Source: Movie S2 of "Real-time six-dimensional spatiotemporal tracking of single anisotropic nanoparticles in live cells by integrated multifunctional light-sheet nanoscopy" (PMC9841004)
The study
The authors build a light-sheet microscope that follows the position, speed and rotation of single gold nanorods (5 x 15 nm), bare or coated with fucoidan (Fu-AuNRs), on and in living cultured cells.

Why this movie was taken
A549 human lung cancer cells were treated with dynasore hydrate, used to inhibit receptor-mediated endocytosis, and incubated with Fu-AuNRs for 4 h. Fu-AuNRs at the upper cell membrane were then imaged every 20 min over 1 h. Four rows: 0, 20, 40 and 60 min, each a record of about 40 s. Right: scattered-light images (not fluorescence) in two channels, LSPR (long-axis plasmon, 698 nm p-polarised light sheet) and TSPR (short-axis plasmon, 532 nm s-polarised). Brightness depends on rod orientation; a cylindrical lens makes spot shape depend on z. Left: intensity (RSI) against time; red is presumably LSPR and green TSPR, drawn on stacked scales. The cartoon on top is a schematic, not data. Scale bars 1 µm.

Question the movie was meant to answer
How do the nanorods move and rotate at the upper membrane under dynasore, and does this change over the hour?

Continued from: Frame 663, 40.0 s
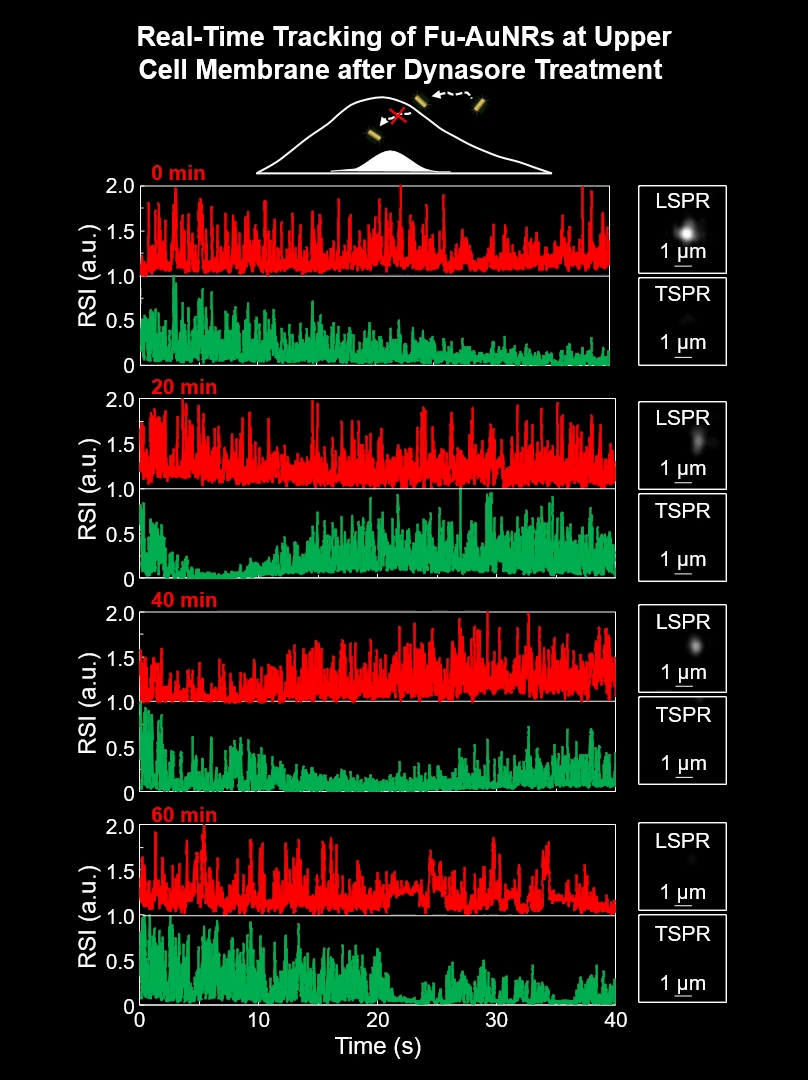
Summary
Fucoidan on each nanorod probably binds A549 surface receptors. Dynasore inhibits dynamin, which normally severs endocytic vesicles, so bound rods should stay at the upper membrane. A free rod this small turns over in about a microsecond (PMC10885195), so flicker slow enough to see implies a rod slowed by its attachment but still reorienting; extra contacts or a tight fold would steady it.

All four rods flicker rapidly and stay within about 0.5 µm of one place, without clear uptake. Slower changes overlie the flicker. The 0 min rod's short-axis peaks fall from nearly 1.0 at 3 s to 0.2–0.3 by 30 s, while long-axis flares continue. The 20 min rod nearly loses short-axis scattering at 5–8 s and recovers by about 20 s. In the 40 min rod, long-axis peaks rise from about 9 s as short-axis peaks sink; the latter partly return after 26 s, as a second scatterer appears about 2 µm away. The 60 min rod pauses at about 21–23.5 s and 34.5–36 s, each time about 0.3 µm from its usual place, then resumes smaller swings. Long-axis values are offset by 1, and each trace seems scaled to its own maximum, so heights cannot be compared between rods.

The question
Partly answered. Under dynasore, the rods remain confined and keep rotating in every record: flicker persists, and 95% of spot positions lie within about 0.5 µm of each rod's median. Part of the flicker is shared by the two channels, so height or whole-rod brightness may add to rotation. Rotation can stop reversibly, as the 60 min rod shows. Change over the hour is not established: only the 60 min rod pauses clearly, the rows otherwise follow no order, and one rod per time, perhaps a different one each time, cannot define a trend. No speed, angle or height is plotted, and the spot images freeze after about 37 s, when the replayed record ends. In the same study's untreated upper-membrane record, the rod travels about 2.5 µm, including a 1.4 µm dash, and its long-axis signal then stays low for about 10 s. That contrast fits dynasore's block, but it is a single rod.

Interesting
First, the 60 min rod's two holds share one site and combine steady orientation with reduced jitter, suggesting a gripping membrane feature, such as a stalled pit or a patch of receptors. In other cells, nanorods fall quiet for tens of seconds in clathrin pits and rotate again after scission (PMC5638882); these holds last under 3 s. The holds are clear; their cause is a guess, and a second rod or an orientation-dependent shift of the spot could imitate the move. Label clathrin or caveolin while tracking rods, and compare hold frequency with sparser fucoidan or added free fucoidan.

Second, the two signals drift over about 5–20 s at 20 and 40 min, far slower than the flicker. The membrane patch may be tilting or creeping, carrying the tethered rod with it. In the study's dynasore records from the attached side of the cell, both signals keep swinging without such losses, so the freer upper membrane may matter. Confidence is low because height and illumination could contribute. Track a membrane dye and isotropic gold spheres, and perturb actin, which dynasore may itself affect (PMC4396812).

Third, short-axis peaks are lower late than early at 0 and 60 min, while long-axis flares persist. Rods may settle into preferred tilts as contacts accumulate. Confidence is low: rods may have been chosen when bright, or drifted in height. Record many rods for minutes, with immobilised rods as controls.

